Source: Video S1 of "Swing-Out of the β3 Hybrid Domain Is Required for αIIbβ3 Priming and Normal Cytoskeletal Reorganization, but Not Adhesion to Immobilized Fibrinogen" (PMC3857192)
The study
The authors express human integrin αIIbβ3, a fibrinogen receptor, in HEK293 cells. They compare the normal receptor with mutants carrying an engineered disulfide bond between the αIIb β-propeller and the β3 hybrid domain, designed to restrict the swing-out movement of the hybrid domain. They test ligand binding, adhesion and cell behaviour on fibrinogen.

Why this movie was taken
It is one of two recordings of cells expressing the normal receptor, the reference for two matching recordings of a mutant. Live cells were added to a cover-glass chamber slide pre-coated with 20 µg/ml fibrinogen and filmed by differential interference contrast (DIC) on a DeltaVision microscope with a 20X objective. There is no fluorescent marker; grey levels show optical relief, not a protein. Single panel, 31 frames; images were taken every 2 min for 1 h. No clock or scale bar is visible in the two frames seen, and no pixel size is given.

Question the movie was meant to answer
How do the shape, edges and contact area of cells with normal αIIbβ3 change over time after they are added to fibrinogen, if they change at all?

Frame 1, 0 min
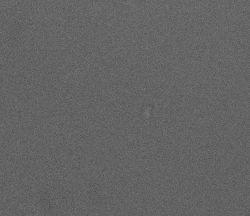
The system is a HEK293 cell meeting immobilised fibrinogen through transfected human αIIbβ3, the receptor platelets use to aggregate and spread. From other work, the resting integrin is bent, with a closed, low-affinity headpiece. Ligand binding favours headpiece opening, in which the β3 hybrid domain swings out as the βI domain rearranges, raising affinity more than 100-fold (PMC4813479). Immobilised fibrinogen clusters αIIbβ3 and makes transfected CHO cells spread at the same 20 µg/ml coating (PMC4305291). Talin, kindlin and Src-family kinases act at the β3 tail, and Rac1 is needed for normal platelet spreading on fibrinogen, although its exact place below αIIbβ3 is debated (PMC6407232); actin then pushes the membrane outward over the ligand. Here the hybrid domain is free to swing, so these cells set the reference for the locked mutant. DIC shows only the resulting shape; receptor conformation has to be inferred.

At the start, no cell has visibly attached or spread: the field is almost bare, with no flattened edge, lamella or filopodium. One faint speck near the centre is a particle or a mark on the coating, too small to be a whole cell. Most added cells are probably still suspended above the focal plane, so adhesion signalling has no visible outcome yet. The low contrast could also hide very thin or out-of-focus cells.

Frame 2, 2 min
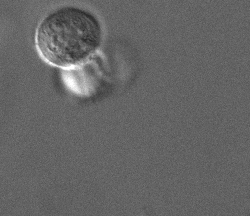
A small cluster of cells has come into view, most simply by settling out of suspension, though a change of focus or field between the frames could also bring it in. The sharpest cell is still a sphere: its outline is smooth and circular, its cytoplasm is granular, and no thin lamella or filopodia extend onto the fibrinogen. Cortical actomyosin tension probably still holds it round, with any αIIbβ3–fibrinogen bonds confined to a small patch underneath. Having the receptor does not flatten a cell at once; bonds probably have to accumulate and signal before actin protrusion can overcome that tension.

At least one blurred neighbour lies against it at another height. The folded material between them could be membrane blebs, ruffles or overlapping cell edges, so it is not evidence of spreading. The earlier faint speck is no longer visible where it lay, which fits a loose particle or a shifted field and says nothing about adhesion.

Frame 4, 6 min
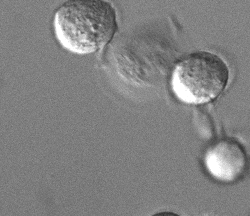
The first sign of spreading on fibrinogen may now be present, alongside cells that are still round. Between two spheres lies a low, finely granular body with a smoother, thin apron along one side, which fits a flattened cell whose lamella extends beyond its organelle-rich centre. If so, αIIbβ3 bonds there have probably recruited enough talin and Src signalling to drive Arp2/3-dependent protrusion; overlapping or out-of-focus cells could look similar.

I would not time this as spreading within four minutes: focus and cell positions changed too much to follow individual cells, so it may have flattened elsewhere and entered view.

The two sharper cells remain rounded under cortical tension, but the one beside the flat body has a short, tapered extension at its margin. Narrow strands and a smooth lobe lie between the other and a blurred round neighbour. These could be protrusions, blebs or cell–cell tethers, and DIC does not show which of them grip fibrinogen.

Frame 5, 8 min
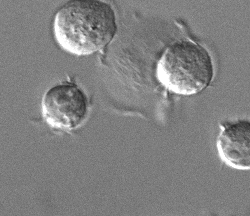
The flattened cell is probably still spreading on fibrinogen, which strengthens the earlier tentative reading. Its neighbour at the upper left barely moved, so the two frames can be compared: the cell's relief is fainter and its thin margin reaches farther out, now ending in a curved, raised ridge. That ridge fits a membrane ruffle, where actin-driven protrusion lifts off before new αIIbβ3–fibrinogen bonds pin it down. Sharper focus could exaggerate the gain.

The other cells remain round, so spreading is not synchronous. The round cell on the flat cell's far side shifted toward it and is probably only loosely held. Its smooth lobe moved with it while the strands toward the lower neighbour disappeared, so the lobe probably belongs to this cell and is not a bridge.

A newly visible round cell bears short, fine projections, as does one at the field's edge, possibly the former blurred neighbour. They resemble filopodia probing the ligand, but could be retraction fibres or small blebs.

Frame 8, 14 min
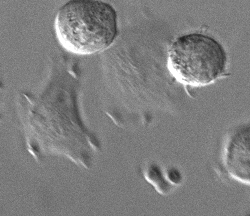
The clearest round-to-spread transition yet shows how quickly a cell can flatten on fibrinogen. The small round cell with fine projections became an angular body with raised edges within two minutes, then kept widening into a thin sheet with faint internal relief, so its outline covers roughly three times its area as a sphere by 14 min. Its early projections now look more like ligand-probing filopodia. Accumulating αIIbβ3 bonds probably triggered Rac- and Arp2/3-driven protrusion and better membrane–substrate coupling, while surface folds supplied membrane.

By 14 min, its edges curve inward between corners bearing short ridges. This fits actomyosin tension between anchored corners, with ruffles where protrusion continues, but adhesions are not labelled.

The earlier flat cell stays thin while its marginal ridges vanish and reappear elsewhere, supporting transient ruffling. The cell at the right edge has begun to leave its spherical shape: its exposed margin is flattened and ruffled at 12 min, with a small fringe outside it at 14 min. The large upper cell remains spherical. The round cell on the right extends and loses fine projections, then shifts away from the flat cell by 14 min, so probing alone has not secured it. The new two-lobed body could be a cell fragment or debris.

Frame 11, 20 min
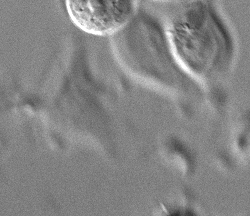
The right-hand round cell has now broken its spherical shape, so spreading on fibrinogen is recruiting cells one by one. It was still round with short-lived projections at 16 min. By 18 min it was broader and angular, with a process reaching out from its lower edge, and by 20 min it is elongated, its granular centre set inside a smoother margin. A long lag and then rapid flattening fits αIIbβ3 bonds accumulating until Src–Rac signalling and actin protrusion overcome cortical tension.

The cell at the right edge keeps spreading: the margin that was ruffled earlier carries a folded fringe by 18 min. The two-lobed body became ridged, so it may be a small live cell or fragment.

The two flat cells still cover about the same ground at 20 min. Their edges become broad and soft as focus and field shift, so whether they thickened cannot be judged here. The upper cell remains spherical.

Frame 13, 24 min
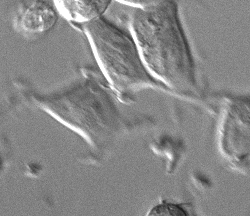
The spread cells are now remodelling into tense, multi-cornered sheets rather than simply enlarging. The right-hand cell that had just elongated at 20 min is already a broad, straight-sided sheet with granules across much of it, so flattening was quick once it began. Its middle neighbour has changed its convex lower margin into a pointed, ruffled corner beside an inward-curving edge. The lower-left cell's apex appears to have withdrawn from the spherical cell, leaving a concave border. This fits actomyosin pulling edges inward between αIIbβ3-anchored corners while actin protrudes at the tips; sharper focus reveals some of the detail but does not easily explain the altered outlines.

The right-edge cell is now broad and angular, supporting its suspected spreading. A thin line runs toward it from the central pair, either a tether or a lamellar edge.

The upper cell stays spherical. A rough, probably blebbing round cell now lies beside it, and a lower cell bears fine projections, so engagement remains asynchronous.

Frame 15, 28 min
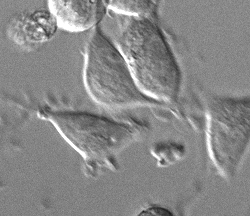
The spread cells keep reshaping, and two neighbours have separated by remodelling the corners where they met. At 26 min the lower-left cell still touched the central cell; by 28 min its upper apex is gone and a gap lies between them. It is now nearly triangular, with a smooth, tense upper border and ruffles at its remaining corners. Local adhesion release followed by actomyosin contraction probably explains this, perhaps promoted by cell contact. Small marks outside the withdrawn edge could be retraction remnants or thin ruffles.

The central cell lost its pointed corner, and its free side bulged outward in the same two minutes. It therefore redistributed its margin rather than simply retracting, probably as corner tension fell and actin pushed elsewhere. The right-edge cell instead sharpened into a straight-sided point.

The thin line toward that cell is now short, separate ridges, favouring a ruffling margin over one taut tether. On the other side, a thin strand links the lower-left cell's outer corner with ruffling material at the edge of view, probably the thin margin of another spread cell. Nearby round cells remain round. Adhesion to fibrinogen is thus dynamic, although αIIbβ3 turnover itself is unseen.

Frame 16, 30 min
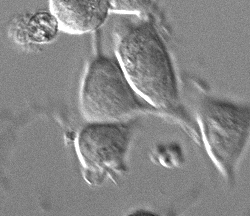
The lower-left cell has partly collapsed from a tense triangle into a compact, steeper-sided body, its outline shrinking by roughly a quarter, showing that spreading on fibrinogen can reverse within two minutes. Its long left corner has pulled in, leaving a small knob, and its right corner has also withdrawn. The lower ruffles persist, so it has not fully let go. Probably αIIbβ3 adhesions at the stretched corners released or slid under actomyosin tension, while actin kept protruding on the lower side.

Beyond the knob, a faint strand bends into a thin arc that runs to the edge of view. A strand was already there before the corner withdrew, so it is probably the thin margin of a spread neighbour outside the view and not only a fibre drawn out by this recoil.

The central cell's lower margin instead advanced into the vacated space and again meets that neighbour, so the separation at 28 min was brief. Its upper neck has narrowed to a thin strand leading to the spherical cell, probably a tether left as the body moved away.

Toward the right-edge cell, the separate ridges have become a continuous, inward-arched edge ending in a tapered process. A lamellar margin stretched toward that cell now fits better than ruffles alone.

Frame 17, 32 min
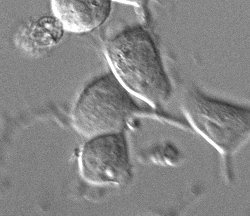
The spread cells are losing anchored corners, and their bodies recoil as cortical tension takes over. The central cell's strand to the spherical cell no longer joins its top. That end has rounded into a smooth arc while the opposite side bulges down and outward, which fits tether release followed by contraction and redistribution of the cell's contents. The tether itself may have broken or swung aside.

The right-edge cell gives the clearest evidence of adhesion holding against tension: its lower corner pulled back while the tip stayed almost in place, leaving a thin process between them. This is probably a retraction fibre still held by αIIbβ3–fibrinogen bonds.

The lower-left cell is rounder, and its folded lower ruffles have given way to a smooth rim with a faint skirt beyond, perhaps a residual thin lamella. The thin arc beyond its old corner stays in place although the knob and body have pulled away, and small ridges lie along its far end near the edge of view. It is therefore held independently of this cell, most simply as the concave margin of a flat neighbour outside the view. A small bead beside the central cell could be a bleb or drifting fragment.

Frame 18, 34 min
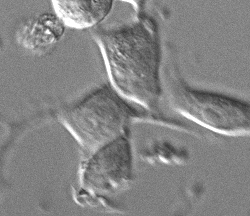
The central cell has re-formed corners after rounding up, so its recoil was a reversible swing in the balance between tension and adhesion, not the start of detachment. Its smooth outline is now four-sided, with a straight, tense outer border ending at a new left corner. That corner meets the thin arc that runs in from the edge of view, so the cell has probably touched the margin of a spread neighbour there, or anchored on the same patch of fibrinogen.

The lower-left cell has replaced its smooth rim with a folded ruffle reaching out over the former faint skirt, which fits renewed Rac/Arp2/3-driven protrusion from a margin that had never fully let go.

The right-edge cell did the opposite: its corner and retraction fibre are gone and its lower side is smoothly convex. The last αIIbβ3 bonds there probably failed under actomyosin tension, or the fibre snapped, within two minutes.

The cell below the sphere broadened at its top while its opposite end narrowed. The sphere and its blebbing neighbour remain unspread.

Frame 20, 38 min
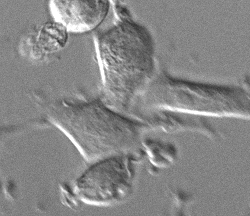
Spreading resumes in part of the group, where cells that had recoiled flatten again on fibrinogen. The central cell changes most: its corners have moved apart, its relief is fainter and its free right margin has advanced, while small ridges lie outside its left corner. This fits renewed actin protrusion stabilised by fresh αIIbβ3 bonds, and its inward-arched outer edge suggests actomyosin tension between anchored corners. That left corner is still joined to the thin process reaching in from the edge of view, so contact with a neighbour may help hold it. Blur at 36 min complicates the timing, but does not explain the changed outline.

The right-edge cell has turned from convex to long and straight-sided, so its earlier corner loss was also reversible. Fine ridges now lie between its thick border and the persistent thin arc below, probably ruffles on a low lamella.

The cell below the sphere thins toward its lower end while its upper part rounds up, suggesting redistribution of cell contents. The lower-left cell instead stays compact: its broad ruffle has contracted to one end, leaving a smooth rim. The small lobed body now lies close to it and may touch it, whereas the sphere remains unspread.

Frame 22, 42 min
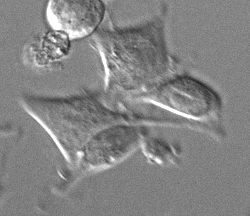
Spreading and recoil now run in opposite directions in neighbouring cells. The lower-left cell, compact at 38 min, re-spreads: by 40 min its end ruffles have given way to a thin apron, and by 42 min this reaches a faint pointed tip while the cell's relief softens. Its granular body also moves against, perhaps over or under, the central cell, so overlap blurs its true margin.

The central cell loses its link to the thin process from the edge of view by 40 min, yet its left corner does not collapse: it sends out a slender process of its own, and a broader, tapered corner advances there by 42 min. This fits fresh αIIbβ3 bonds stabilising a protrusion that no longer depends on that neighbour. The cell below the sphere goes from oval to a flat, four-cornered sheet with inward-curving edges, as expected for tension between anchored corners.

The right-edge cell stays long at 40 min, then its far end pulls in within two minutes, leaving a thick, oval body with a thin skirt and pointed tail. Probably distal adhesions failed under actomyosin tension while others held. The sphere remains unspread.

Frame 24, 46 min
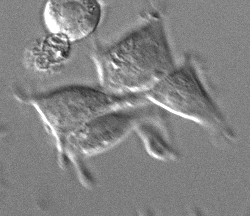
The spread cells are exchanging anchors while staying attached, and the right-edge cell reverses its collapse. It is still compact and rounded at 44 min, when the long thin arc below it is lost, leaving a faint trace. By 46 min it is a low, straight-sided sheet with a new upper corner and a long tail toward that trace. Actin protrusion, stabilised by fresh αIIbβ3–fibrinogen bonds, probably re-stretched it within two minutes, perhaps over ligand already used.

The central cell's left corner extends into a curled tip while its upper border bows outward, fitting local protrusion or relaxed edge tension. The lower-left cell's thin apron breaks into folds by 44 min, then finger-like processes replace them, though overlap leaves their owner uncertain.

The cell below the sphere pulls its thick body back from the corner beside the sphere between 44 and 46 min, leaving only a thin margin there, yet holds a ruffled corner opposite. The small lobed body, now elongated, looks continuous with the lower-left cell, so it may be an attached fragment or protrusion. The sphere remains unspread.

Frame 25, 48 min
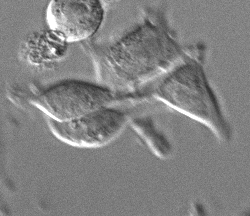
The two overlapping cells have let go of fibrinogen along their shared lower-left side and recoiled, while holding on elsewhere. Within two minutes the finger-like processes disappear. The lower-left cell closes into a smooth, convex, steep rim there, and the central cell's long straight edge shortens and swings inward, leaving a lens-shaped body. Probably αIIbβ3 adhesions under those tips released and actomyosin tension rounded both margins. The border between the cells is now clearer, but does not settle which one owned the fingers.

The central cell's left tip instead carries fresh folds beyond its corner, so actin is probably still protruding there. The lobed body has become a straight process joined to the lower-left cell's right corner, favouring an extension of that cell over a loose fragment.

The right-edge cell thickens and its tail shortens modestly, while its new upper corner ruffles. The cell below the sphere blunts its upper corner into ruffles, yet keeps a thin margin toward the still-unspread sphere.

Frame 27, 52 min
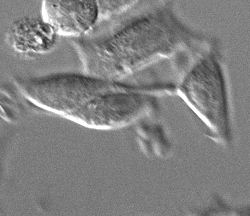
The central and lower-left cells replace their recoiled, notched outline with one long, smooth margin, showing renewed stretching on fibrinogen. The border between them blurs by 50 min and has largely gone by 52 min. Probably one cell has flattened over or under the other; fusion is possible but unproven, and the oval body still inside could be the second cell or a nucleus. The left corner draws into a long taper after its folds peak at 50 min. This fits ruffling followed by stable αIIbβ3 anchorage, with actomyosin tension straightening the edge.

The right-edge cell narrows as its left corner pulls away from the pair, drawing their connection into a thin, straight strand, while its tail holds and gains a fine spur. The cell below the sphere widens toward it, its ruffled corner becoming a thin sheet with an inward-arched edge. The lower-left cell's straight process crumples into finger-like folds, so it is active membrane and not a fixed anchor.

A further cell body with a steep border moves into view beside the sphere at 50 min. The sphere itself remains unspread.

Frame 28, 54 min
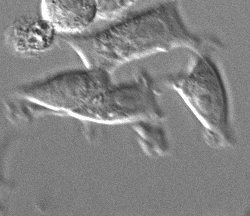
The strand between the central pair and the right-edge cell has given way, and the freed end has spread rather than rounded up. Within two minutes the pair's tapered right end becomes a broad, blunt sheet edged with short ridges. Losing that pull probably let Rac/Arp2/3-driven protrusion widen the margin, with αIIbβ3 bonds holding it down. The strand may have snapped, detached or been absorbed; faint material remains at the right-edge cell's blunted corner.

The pair's smooth upper border has become notched beside a shoulder that meets the cell below the sphere. This weakens the idea of fusion and favours two overlapping bodies, without settling it. New folds fringe the left taper, so that anchored corner is ruffling again, while the lower-right finger-like folds persist.

The right-edge cell bows outward, and its tail spur becomes a small looped ruffle while the tip holds. Its upper end now meets the arched margin of the cell below the sphere, which is more sharply defined partly through focus. The sphere remains unspread, its round edge still distinct from the newly arrived body beside it.

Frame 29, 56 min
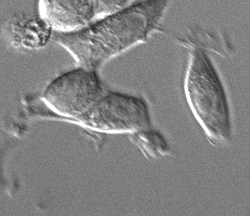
The central and lower-left cells have recoiled together, and the cleft and sharp border now between their two thick bodies make fusion unlikely; overlap was the better reading. The broad right-hand sheet formed after the strand gave way was short-lived: its ridges are gone and a smooth, steep rim replaces it, so its adhesions had probably not matured enough to resist actomyosin tension. On the left, the central cell's body pulls out of the long taper, leaving a thin skirt and small ruffled tips near the old corner, probably still held by αIIbβ3–fibrinogen bonds. The skirt runs without a break into the lower-left cell's rim, so it may be that cell's lamella lying under its neighbour. The lower-right folds also persist, so the pair has contracted without detaching.

The cell below the sphere loses its contact with the right-edge cell, its arched margin withdrawing to a short, spurred corner. The right-edge cell loses its left corner and tapers into a spindle, with a fan of fine ridges at its upper end. These fit renewed ruffling, though some may be remnants of the withdrawn neighbour. The sphere is now partly overlapped by the body beside it, but a curved edge inside the overlap shows that it has not spread.

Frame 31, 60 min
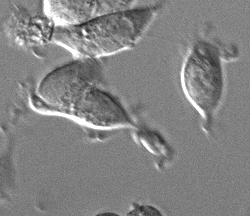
The cells end the hour still trading anchors, with no sign of a stable spread state. The right-edge cell shows the cycle at its fastest: its lower end rounds up by 58 min, then by 60 min it has a new narrow tail and a looped ruffle beside its broadened upper end. Probably lost αIIbβ3 anchorage let actomyosin shorten it, before actin protrusion resumed at both poles.

In the overlapping pair, the lower-left cell's body tapers toward its folds, which gather into a stalked lobe with a ruffled tip, fitting tension against an end that still holds. The left skirt survives to 58 min, then shortens into a thicker rim, while the central cell's upper shoulder softens into a thin apron.

The cell below the sphere loses its spurred corner and tapers elsewhere. The sphere's region looks broad because a second body overlaps it; its own curved edge is still traceable and no wider than before, so it shows no spreading. Normal αIIbβ3 thus accompanies repeated, asynchronous spreading and recoil; hybrid-domain swing-out may enable this, but only comparison with the mutant can test it.

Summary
HEK293 cells grip surface-bound fibrinogen through αIIbβ3. The resulting bonds probably signal through Src-family kinases and Rac to actin, which pushes thin margins outward, while actomyosin tension pulls them back. Cell shape shows that balance; receptor conformation and signalling are unseen.

No cell is clearly visible at 0 min and a sphere is in view at 2 min. A probable flat cell appears by 6–8 min. Others flatten asynchronously: one small round cell roughly triples its outlined area between 8 and 14 min, the right-edge cell starts to spread by 12–14 min, and another goes from round at 16 min to elongated at 20 min and a broad sheet by 24 min. The sheets then remodel. The lower-left cell loses about a third of its outline between 28 and 32 min and re-spreads by 42 min; the central cell rounds up at 30–32 min and widens again by 38–40 min. Neighbours then alternate spreading and recoil to 60 min, often within 2–4 min. Some keep thin attached tails or skirts while their bodies contract. A thin process, probably from a spread cell outside the view, touches the group's left corner until 38 min and is gone by 40 min. The large upper cell shows no spreading all hour; a second body overlaps it from about 56 min, but its round edge can still be traced.

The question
Yes, shape, edges and apparent contact area change, and repeatedly. Most followed cells go from round to flat and angular, with ruffles, inward-curving edges and thin tails (8–24 min). Spreading is then not maintained: corners withdraw and bodies compact at 28–32 min, individual cells flatten again at 34–42 min, and spread, recoiled and tapered shapes are mixed from 42 to 60 min. The second recording of normal cells shows the same course: round at 8 min, angular and flat by 16–24 min, then repeatedly tapering and recoiling.

The movie answers shape and edges clearly but contact area only partly. DIC outlines do not measure adhesion, cells overlap and leave the field, and focus or field shifts blur early timing, notably at 0–6 and 20–22 min. On its own it cannot show that αIIbβ3 or hybrid-domain swing-out causes the behaviour. In the two mutant recordings the followed cells stay round, turn blebby or keep a small, low outline for the hour, without broad angular sheets or recoil cycles. That fits a need for hybrid-domain swing-out, but only a few cells are seen and receptor level and viability are not shown.

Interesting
1. Spread cells repeatedly recoil and re-spread (28–42 and 42–60 min). Adhesions may fail before maturing, or contractility may pulse. I am confident of the shape cycle, not of its cause. Image paxillin and F-actin by TIRF, with and without low-dose blebbistatin or a Src inhibitor.

2. The large upper cell stays round beside spreading neighbours. It may have little surface receptor, high cortical tension, be mitotic or be poorly viable. The difference is clear; its cause is unknown. Label live cells with a non-blocking αIIbβ3 antibody, DNA and viability dyes, and relate spreading lag to receptor level. HEK293 cells given β3 can also display αvβ3 (PMC1906830), so untransfected and β3-only cells should test that route.

3. Cells seem mechanically linked: as a strand between two cells disappears, one freed end broadens into a sheet (52–54 min), then recoils by 56 min. Tension release may trigger brief protrusion. This is one event with overlap, so confidence is low. Cut strands by laser while imaging a Rac sensor and membrane label, with isolated cells as controls.

